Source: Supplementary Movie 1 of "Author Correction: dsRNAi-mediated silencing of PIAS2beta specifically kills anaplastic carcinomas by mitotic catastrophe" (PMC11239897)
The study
The authors use double-stranded RNA interference (dsRNAi) to silence PIAS2beta (PIAS2b) in human thyroid cancer cells and test what this does to them.

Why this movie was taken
It compares control and PIAS2b-silenced cells in two lines, shown one after the other: first CAL-62 (anaplastic thyroid carcinoma, ATC), then B-CPAP. The heading calls B-CPAP an ATC line; the correction says this is an error and should read PDTC (probably poorly differentiated thyroid carcinoma). In each part the left panel is ns-dsRNAi (apparently the control; abbreviation not explained in the text available) and the right panel is PIAS2b-dsRNAi. Grey appears to be transmitted light; the red marker is not identified. Filming starts at day 2 after transfection. Each panel has its own clock (h:min:s), from 00:00:00 in the first CAL-62 frame to about 20 h 40 min in the last B-CPAP frame; it probably restarts between parts. No scale is given.

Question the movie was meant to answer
Does PIAS2b dsRNAi change how the cells behave over time compared with ns-dsRNAi, and is the response the same in both lines?

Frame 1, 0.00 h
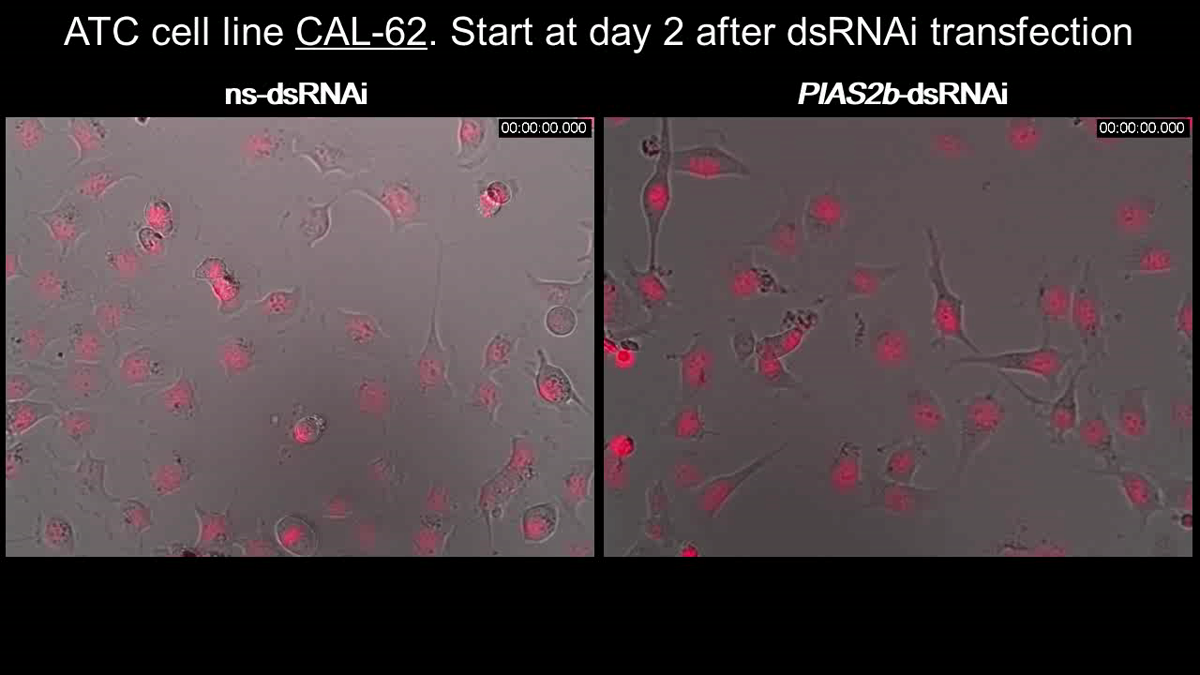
CAL-62 cells come from an anaplastic thyroid carcinoma, a dedifferentiated cancer whose cells typically crawl singly and divide quickly. In culture they spread on the substrate in interphase, round up as chromosomes condense for mitosis, then divide and respread. PIAS2b is one splice form of PIAS2, a SUMO E3 ligase. Such ligases help UBC9 attach SUMO to target proteins, and in other systems SUMOylation regulates transcription, DNA repair and chromosome segregation. The experiment asks whether cells depleted of PIAS2b can still migrate, divide and survive.

Two days after transfection, both populations are still largely alive and attached. Most cells are spread, with one marker-positive nucleus; the marker is unidentified, but its nuclear pattern suggests a chromatin label. The PIAS2b-dsRNAi field holds several spindle-shaped cells with long, thin processes, while many control cells are broader, though some also carry long extensions. This could be an early effect of silencing or ordinary variation between fields.

Both fields also contain rounded cells, and a few compact, intensely labelled bodies lie at the edge of the silenced field. These could be mitotic cells with condensed chromosomes or dying cells with shrunken nuclei. A single frame cannot separate them; whether they divide and respread, or stay round and fragment, will.

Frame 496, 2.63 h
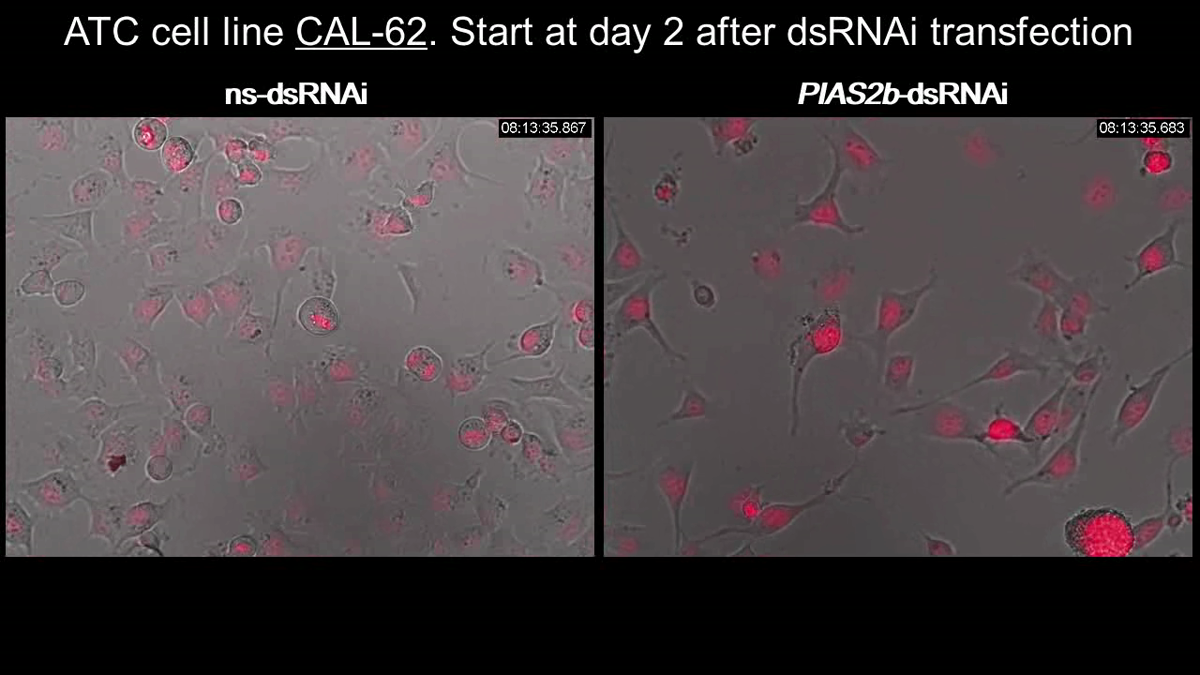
PIAS2b-silenced CAL-62 cells are already dying within the first hour, although both populations keep dividing over the 8 h 14 min shown on the panel clocks. A spindle-shaped silenced cell pulls in its long processes by about 20 min, blebs, and by 2 h is a compact, intensely marked ball that shrinks without dividing to the end of the interval. A second spread cell contracts by 1 h and blebs by 1 h 20 min. Neither shows a plate or furrow first, which favours apoptosis-like death from interphase over failed mitosis.

Mitosis nevertheless works in other silenced cells. One round cell holds a plate-like bar from about 5 h 12 to 5 h 32 min and is two daughters by 5 h 52 min; its neighbour rounds and divides by 7 h. All four daughters are respreading by about 8 h, so silencing has not blocked division in every cell, perhaps because knockdown is uneven.

Control cells repeatedly round up and divide, and their field becomes more crowded while the silenced field does not. A giant silenced cell, with a huge granular marker-positive mass, crawls in spread and rounds between 6 h 20 and 7 h; it is probably polyploid or multinucleate, and its origin was not seen.

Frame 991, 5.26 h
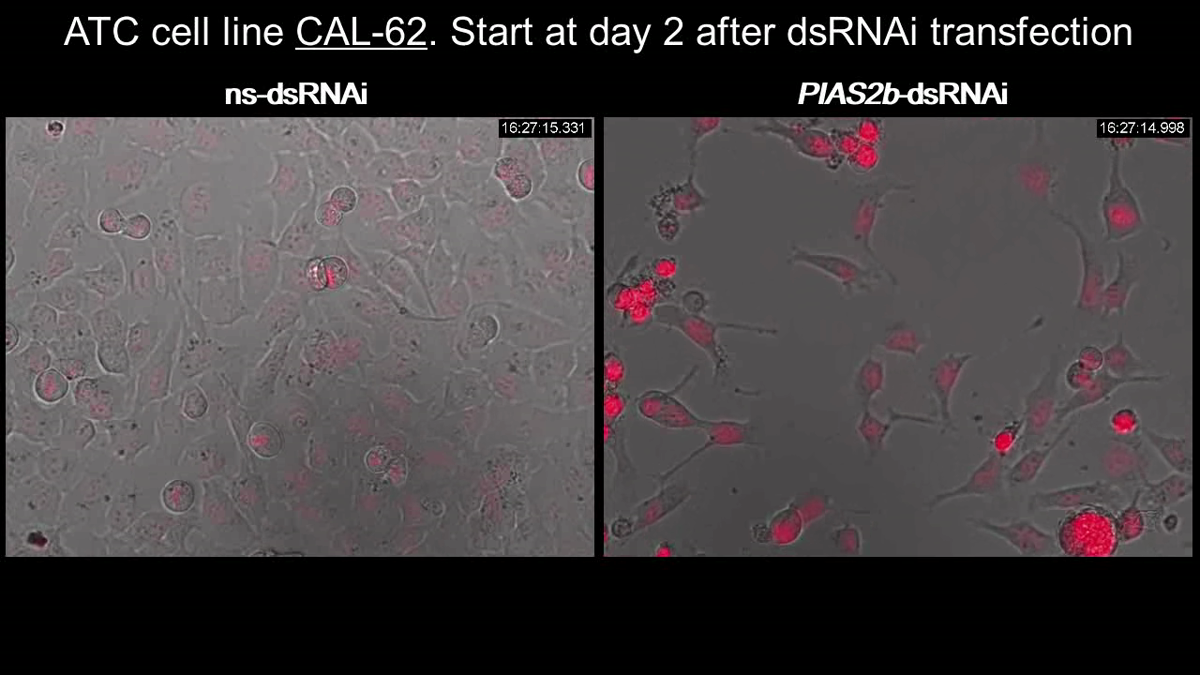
The two CAL-62 populations now diverge clearly: control cells fill the substrate, while PIAS2b-silenced cells accumulate deaths. Between 8 h 14 min and 16 h 27 min, control cells keep rounding and dividing. Since the start their nuclear marker has dimmed to about half, against a loss of about a quarter in the silenced field; faster dilution by division could explain this, though bleaching also contributes.

In the silenced field, the area of compact, intensely labelled bodies, giant cell aside, roughly doubles. One attached cell collapses into a lobed, bright mass within about 20 min of 9 h 54 min, and another rounds and breaks into bright lobes by about 10 h 30 min. Most such bodies never respread, favouring death with condensed or fragmented chromatin. One cluster travels with a crawling cell, so survivors probably drag corpses along.

Division succeeds in some silenced cells: a round pair near the field centre at 12 h 15 min loosens and begins respreading. In another it apparently fails. That cell holds a plate near 12 h and is two rounded bodies by 12 h 15 min, but they come back into one round outline by about 13 h 25 min and respread as an oval, probably binucleate cell. Cytokinesis seems to have regressed. The giant cell stays round and undivided, too long for normal mitosis.

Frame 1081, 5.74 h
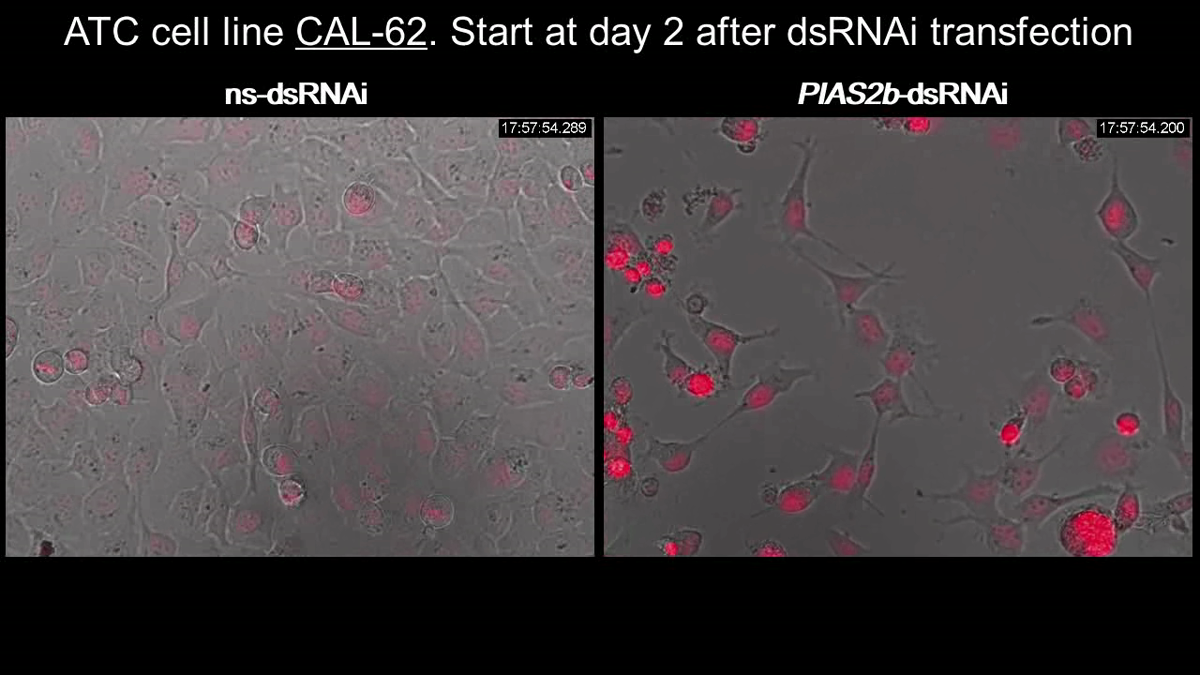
A silenced CAL-62 cell whose daughters had apparently failed to separate now dies from the spread state. Below the large corpse cluster, the oval, probably binucleate cell lies against a smaller neighbour at 16 h 27 min, and by 16 h 47 min the two have contracted into adjoining bodies. By about 17 h 10 min one, probably the oval cell, has become a bumpy, intensely marked mass, and it then stays a compact ball while the dimmer body beside it puts out a process again. Collapse within about 40 min, with no new metaphase plate seen, favours apoptosis-like chromatin condensation. Because it follows the failed division by more than three hours, it could be a delayed consequence of mitotic error, as in mitotic catastrophe in other systems (PMC8998610), although the two touching cells make the identity probable rather than certain.

Control cells show the contrast: one has a metaphase bar at 16 h 47 min, two separated chromatin masses by 17 h 07 min, and loosening daughters ten minutes later. Their mitotic machinery is therefore working briskly.

Surviving silenced cells still crawl and extend long processes across the bare substrate, so their cytoskeleton remains active. The giant cell remains round and undivided, consistent with arrest or death.

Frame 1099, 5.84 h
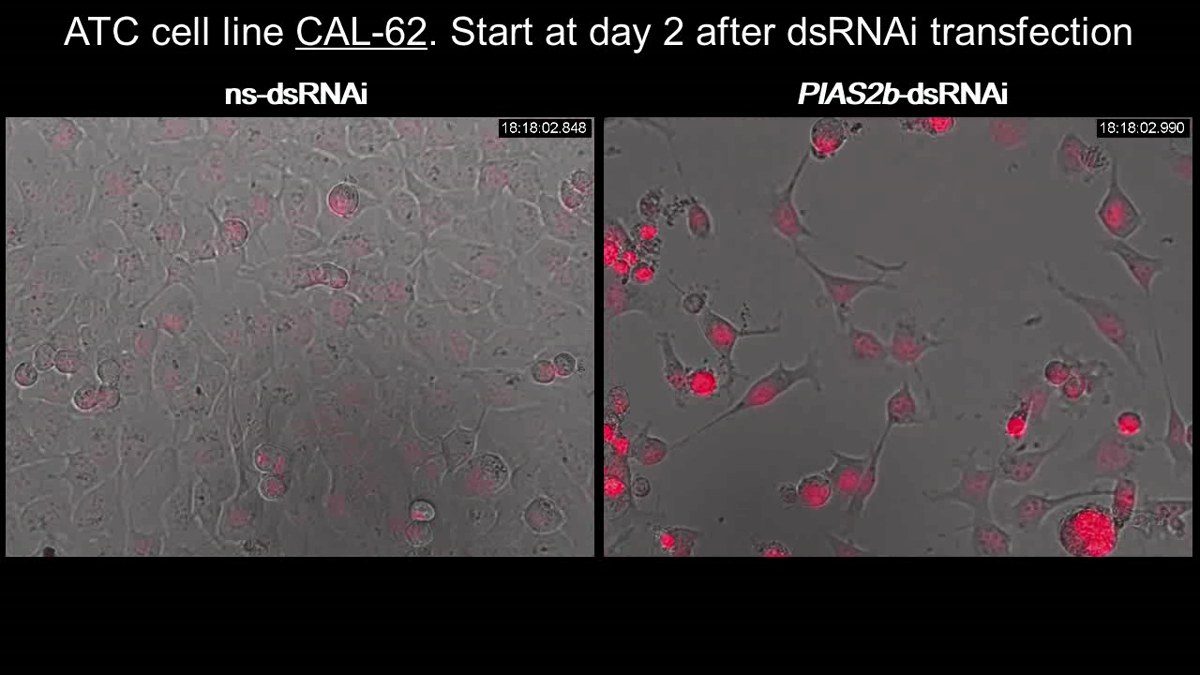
Silenced CAL-62 cells are losing their grip on the substrate one at a time. In the cell with a small dark body against its side, the cell body narrows by 18 h 08 min and is round and granular-edged ten minutes later. Its marker stays a broad mass, with no clear plate, so this could be mitotic entry or the start of another death. Whether it divides will decide. A second cell, near the upper corpse cluster, retracts into a small oval and leaves debris behind, which fits loss of adhesion but could also be tail retraction during crawling.

Control cells keep completing mitosis: one round cell with a bar-like plate at 17 h 58 min is replaced by two adjoining round cells by 18 h 18 min, probably its daughters.

The compact silenced bodies still have not respread, and the giant cell remains undivided, strengthening the case for arrest or death. Other silenced cells keep long processes and smooth nuclei, so the response is not synchronous.

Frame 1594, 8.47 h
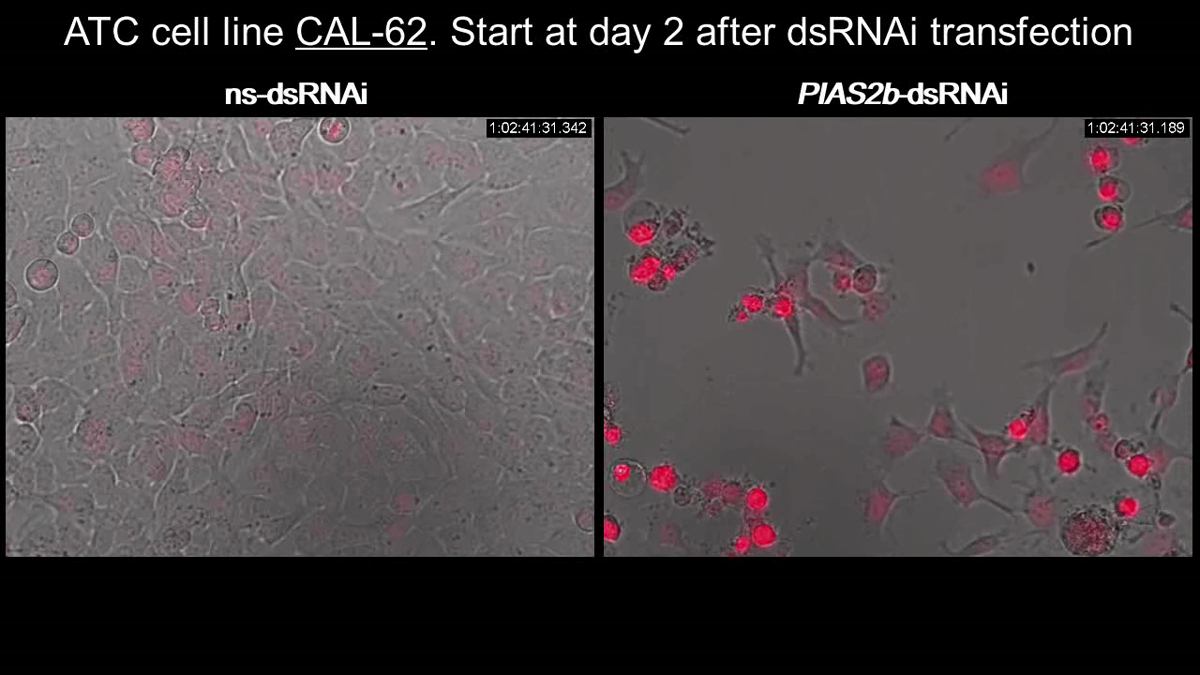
Death now outpaces replacement in the silenced CAL-62 culture, and it strikes cells that have just divided. One silenced cell rounds by 19 h 18 min, holds a plate until about 19 h 58 min and is two daughters by 20 h 09 min. Neither respreads: both bleb together at 21 h 09 min and are compact, intensely marked balls by 21 h 49 min. One daughter of another silenced division at about 19 h 55 min also seems to collapse, near 22 h 35 min. Damage carried through mitosis could explain such paired deaths. The cell left undecided at 18 h 18 min never visibly divided; it condensed by about 18 h 48 min and stayed a bright ball. By 26 h 42 min one corpse has a ballooned membrane around a shrunken nucleus, probably secondary necrosis as ion control fails.

The giant cell appears to be dying too. Its marker holds until about 18 h, then falls steadily to roughly a third by 22 h 20 min and a quarter by 26 h 50 min, leaving a dark, granular body; chromatin breakdown or leakage could explain this.

Other silenced mitoses succeed: the cell with a bar at 21 h 09 min yields two daughters by 22 h, and several that round after 24 h divide and mostly respread by 26 h 42 min. Controls keep a nearly continuous layer and keep dividing. One rounded control cell persists undivided for hours, so prolonged rounding alone is not specific to silencing.

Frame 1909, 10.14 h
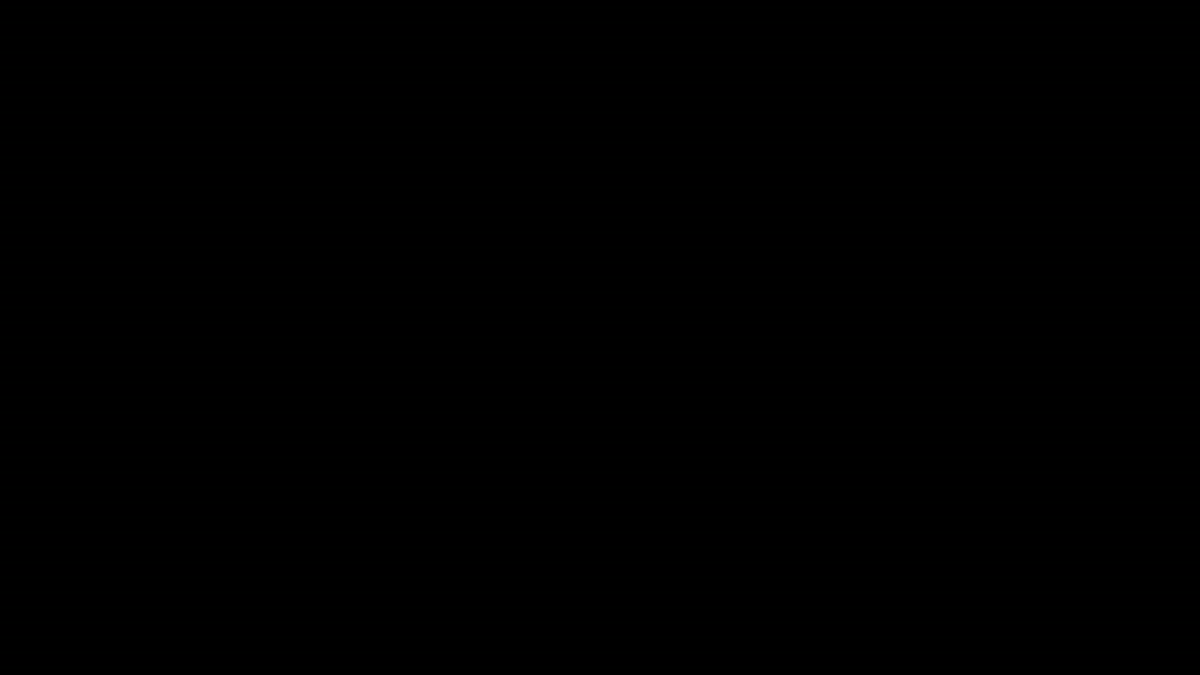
Control CAL-62 cells keep dividing even in a nearly continuous layer, while the silenced culture does not recover. Around 28 h 32 min, several control cells hold metaphase-like bars. By 29 h 22 min, one is pinched with two chromatin masses, and at 31 h 03 min another has separated chromatin while its neighbours are still condensed. Crowding has therefore not stopped the control cycle.

The giant silenced cell never divides. Only about a sixth of its earlier marker signal remains, as a granular residue, which supports death rather than mitotic arrest. Most corpse-like bodies never respread. Surviving silenced cells still crawl across bare substrate, some with compact bodies attached, so motility outlasts the population's ability to replace its losses.

Late silenced mitoses can still finish: one cell rounds by 31 h 03 min, shows bar-like chromatin by about 31 h 20 min, and is two adjoining daughters by about 31 h 33 min. Other cells that round late remain unresolved because the sequence then goes black, probably before the B-CPAP part. Death with insufficient replacement therefore explains the sparse field better than a complete mitotic block.

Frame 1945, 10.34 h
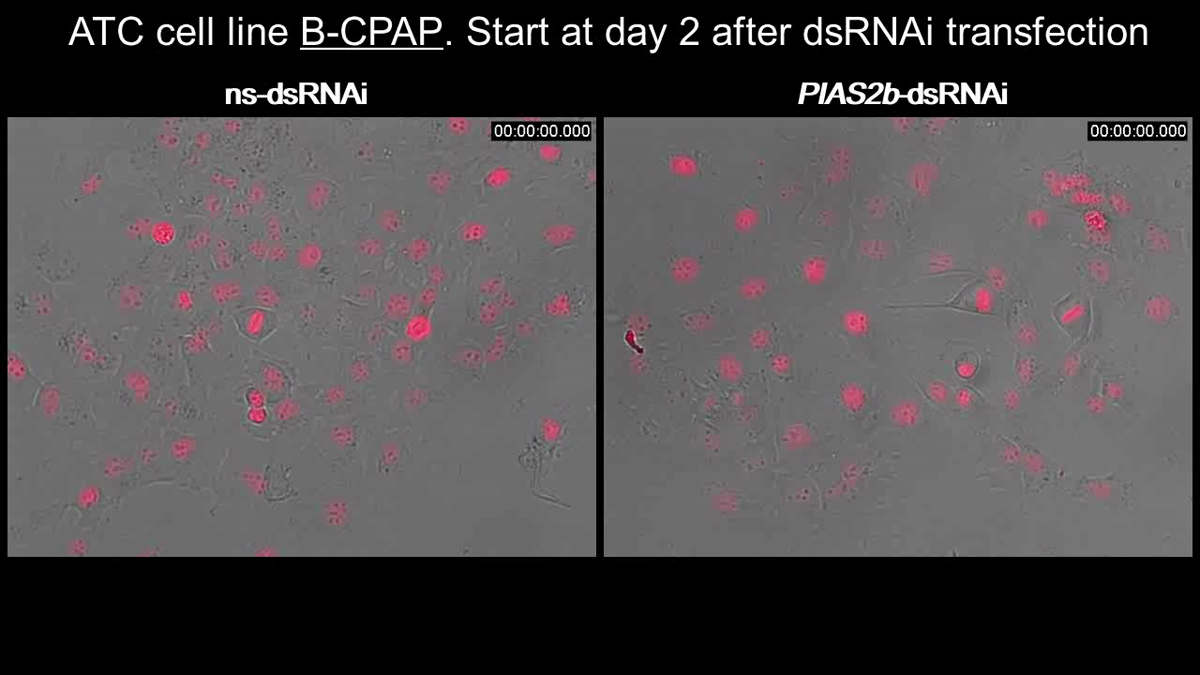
The experiment now turns to a second population, B-CPAP cells, probably from a poorly differentiated thyroid carcinoma. Both clocks restart at zero, so this is a baseline at day 2, not a continuation of the CAL-62 deaths. These cells lie so flat that their borders are faint. Most nuclei are broad, with dark spots that are probably nucleoli excluding the marker, which supports a chromatin or nucleoplasmic label.

Both populations contain mitotic-looking cells. A rounded control cell holds an elongated chromatin bar, and two small, adjoining bright cells nearby are probably recent daughters. A PIAS2b-silenced cell also has a plate-like bar, so silencing has not prevented mitotic entry in every B-CPAP cell. Another silenced cell is round with compact chromatin, either mitotic or dying.

The silenced field has somewhat fewer nuclei, but seeding or field choice could explain that. It shows no large corpse clusters; whether its rounded cells divide or collapse will show if B-CPAP shares CAL-62's sensitivity.

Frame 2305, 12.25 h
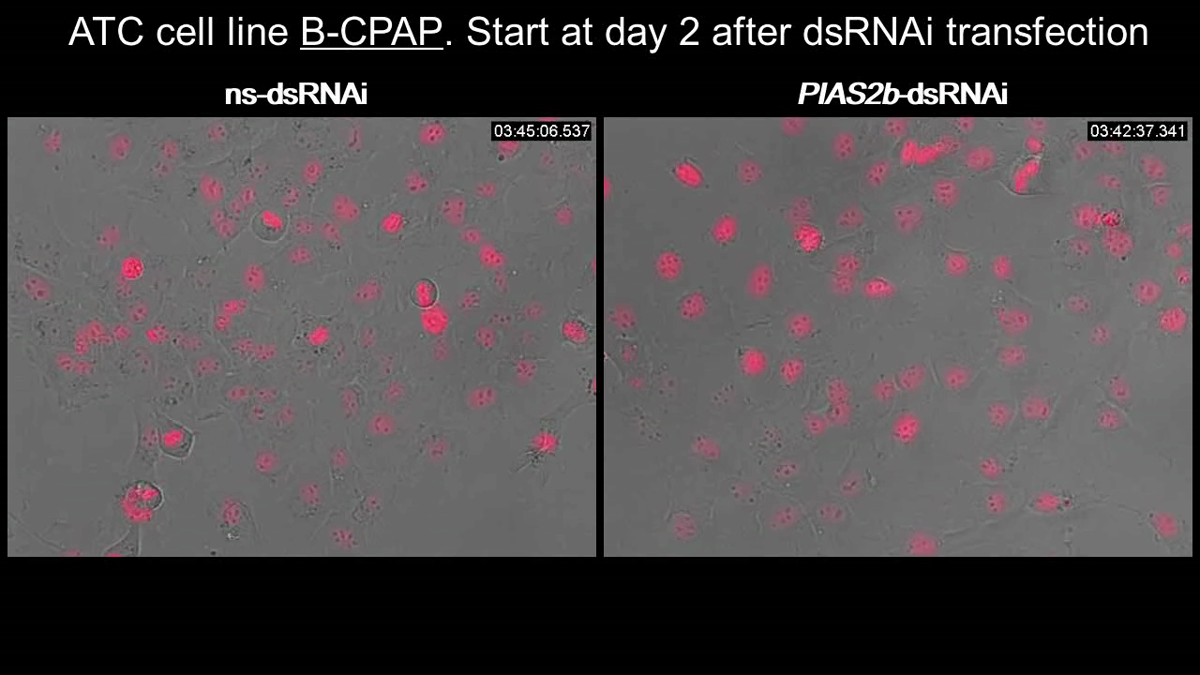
B-CPAP cells are still completing mitosis after PIAS2b silencing, with no sign yet of the death wave seen in CAL-62. In the first half hour, the spindle-shaped silenced cell with compact chromatin gives way to two small round cells, and below it another round cell holds two separated chromatin masses; both sites later carry paired, flatter nuclei, so daughters exit mitosis and respread. Toward the top of the field, a cell condensing at about 2 h 33 min is replaced by two round cells by 3 h 11 min, whose nuclei then flatten. The compact round cell I left undecided also appears to have respread, favouring mitosis over death.

Two silenced cells behave differently. One rounds by 2 h 33 min, then blebs and becomes a single lumpy, bright mass without resolved daughters; it could be failed division or early death. Beside the cluster of nuclei near the upper edge, a compact, lumpy, intensely marked body never divides or respreads, and shrinks into a dark-rimmed granule over the interval. It is probably a corpse, so occasional death does occur.

Controls also divide, and one control cell or cluster carries a large, multilobed marker mass, so abnormal nuclei are not specific to silencing. Slower depletion or lower dependence on PIAS2b could explain the weaker response so far.

